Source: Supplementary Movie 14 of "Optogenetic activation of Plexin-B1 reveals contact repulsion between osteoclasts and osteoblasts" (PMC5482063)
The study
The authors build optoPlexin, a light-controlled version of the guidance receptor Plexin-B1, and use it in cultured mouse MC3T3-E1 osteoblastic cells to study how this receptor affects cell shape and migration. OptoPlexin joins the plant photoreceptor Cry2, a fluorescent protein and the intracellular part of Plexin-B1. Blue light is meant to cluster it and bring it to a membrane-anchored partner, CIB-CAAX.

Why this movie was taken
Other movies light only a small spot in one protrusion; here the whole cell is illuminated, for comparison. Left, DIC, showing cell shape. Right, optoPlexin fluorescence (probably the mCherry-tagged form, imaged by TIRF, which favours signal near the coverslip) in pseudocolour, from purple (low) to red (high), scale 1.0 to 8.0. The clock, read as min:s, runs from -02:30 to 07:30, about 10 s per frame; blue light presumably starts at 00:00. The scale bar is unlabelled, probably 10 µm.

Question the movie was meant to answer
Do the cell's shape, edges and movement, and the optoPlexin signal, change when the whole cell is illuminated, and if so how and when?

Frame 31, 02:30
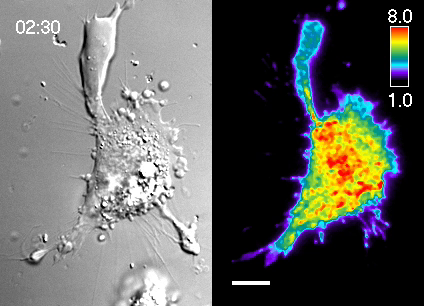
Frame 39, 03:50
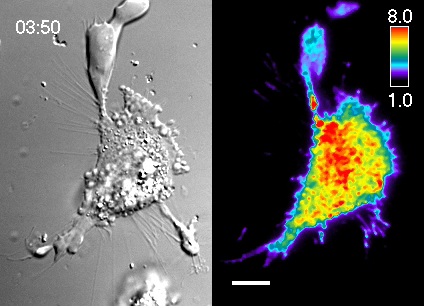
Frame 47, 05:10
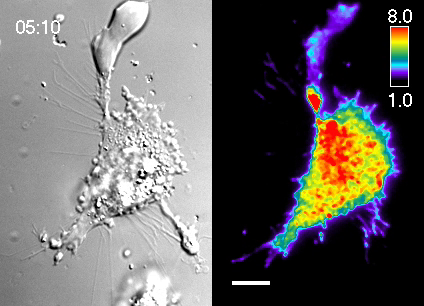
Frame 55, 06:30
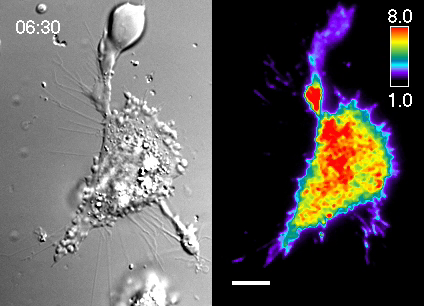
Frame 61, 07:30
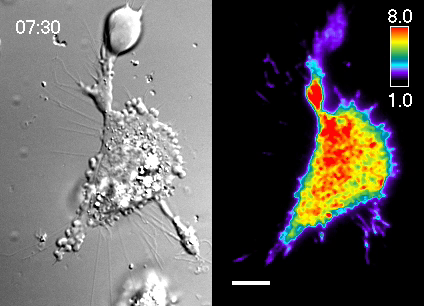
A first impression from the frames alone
A saturated optoPlexin bead forms where the ventral signal had been weakest and precedes a small sheet there. Seen: around 01:40 this stretch lies in or near the dim gap between lamella and body. By 03:40-03:50 it holds a compact bright bead, which grows to the top of the scale by 04:50 and persists to 07:30, separated from the body by a narrow waist. A thin sheet appears in DIC over it only by about 06:20. The signal therefore comes more than two minutes before the visible spreading. Inference: a residual neck membrane may settle on the glass, gather excess membrane, or trap clustered Cry2-plexin. If adhesion truly forms here, it forms at a site of very high plexin signal, the opposite of what Rap inactivation alone predicts. Closer contact under TIRF is the simplest explanation, but the delay and compactness are not explained by the background.

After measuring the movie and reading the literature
Retracting cell stalk suddenly brightens near the glass
In one cell, after blue light collapses the front into a thin stalk, a bright spot of light-controlled receptor switches on under the stalk within about ten seconds and widens, probably because the stalk settles onto the glass, and a flap grows later beside it, not on it.

This is one event in one cell, and the decisive tests cannot be run: the movie has no membrane, adhesion or actin marker. It did not recur in five other movies, but all five used local light.

What is seen. Whole-cell light collapses the front lamella into a club joined to the body by a thin stalk. Between 03:40 and 03:50 the optoPlexin signal under the stalk jumps from 4.6 to 6.5 on the display scale, reaching 7.7 by 04:20-04:30, while body and whole-cell signals stay flat. The rise is over three times the 99.9th percentile of 10 s changes in the body. The patch persists to the end and its area above level 5 grows fivefold. The display saturates, so true height is unknown.

What the first reader had wrong. The stretch was dim early on but by 02:20-02:40 was already brighter than the distal lamella, and the bead's fixed position lay at the cell edge until the stalk swept onto it. The narrow waist later fills. DIC widening begins at 04:50-05:10, so the lag is one to two minutes. Above all, the web does not lie over the bead: it spreads 10-17 pixels beyond the bright edge, where the TIRF signal equals background, and the panels register within 2 pixels. It is therefore raised from the glass or nearly free of optoPlexin. Spreading at very high plexin signal is not supported.

Cause is inference. Recruitment had plateaued by one minute. Through the step the stalk's DIC width stays at 5-6 pixels, although the same measure detects its earlier narrowing and later widening. That counts against membrane or cytoplasm visibly piling up and leaves closer contact with the glass as the simplest account, about 60%. Against it, DIC shows no sign of settling either, and the supporting comparison in Movie 16 overlaps its own control. Trapped Cry2-plexin, about 20%, is not excluded.

The paper says only that protrusions collapse. Figures 2, 4, 5 and 9 and Supplementary Figures 5 and 16 show other cells or conditions. The nearest result is the paper's own: bright retracting areas keep paxillin while protrusions form where plexin is low. Protrusion after Rho-GEF recruitment is related but different. What is left as new is a single, well-timed event of low interest. A CAAX reference channel, paxillin and repeats under whole-cell light would decide it.

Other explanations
1. Local trapping or clustering of Cry2-plexin without shape change: about 20%. For: abrupt, compact, no DIC change at the step. Against: smooth five-fold growth in area; body recruitment already at plateau. Not excluded.
2. Membrane or cytoplasm gathered in, or pushed into, the stalk: about 15%. For: distal box falls about 470 as the neck rises about 370 over f36-39. Against: DIC width is constant at 5-6 px through f44, no bleb enters in DIC, and the waist is dimmest then; later neck gain (1,190) has no distal loss.
3. Plexin-driven adhesion or spreading: about 3%. Against: the DIC web lies where TIRF is at background.
4. Display, focus or splice artefact: under 2%.

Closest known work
Nearest opened: PMC5482063 (source). Same: optoPlexin-bright retracting areas keep contact (paxillin rises), with protrusion where plexin is low. Different: local light, no stalk bead. Left as new: one local TIRF step on a collapsed stalk under whole-cell light, followed by an adjacent TIRF-dark web.
PMC12113259 (opened at passages): recruiting a RhoA GEF gives retraction or protrusion. Different: GEF, local light, no bead.
PMC4381785 (opened at passages): filopodia emerge from contracted actin patches on dendrites. Different: neurons, no collapse.
PMC11378911 (abstract opening only): Rho active in retractions, absent from protrusions.

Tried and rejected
Global light, focus or display change: rejected. Misregistration of panels: rejected. Web lying over bead: rejected. Visible swelling of the neck at the step: not found; the same width measure does detect narrowing at f32-36 and widening after f44, so the null counts. Mass transfer: inconclusive. S16 geometry test: overlaps its body control. Other movies' largest rises, compared with sampled frames, lie mainly in lit areas or moving protrusions. Literature searches gave no direct match.

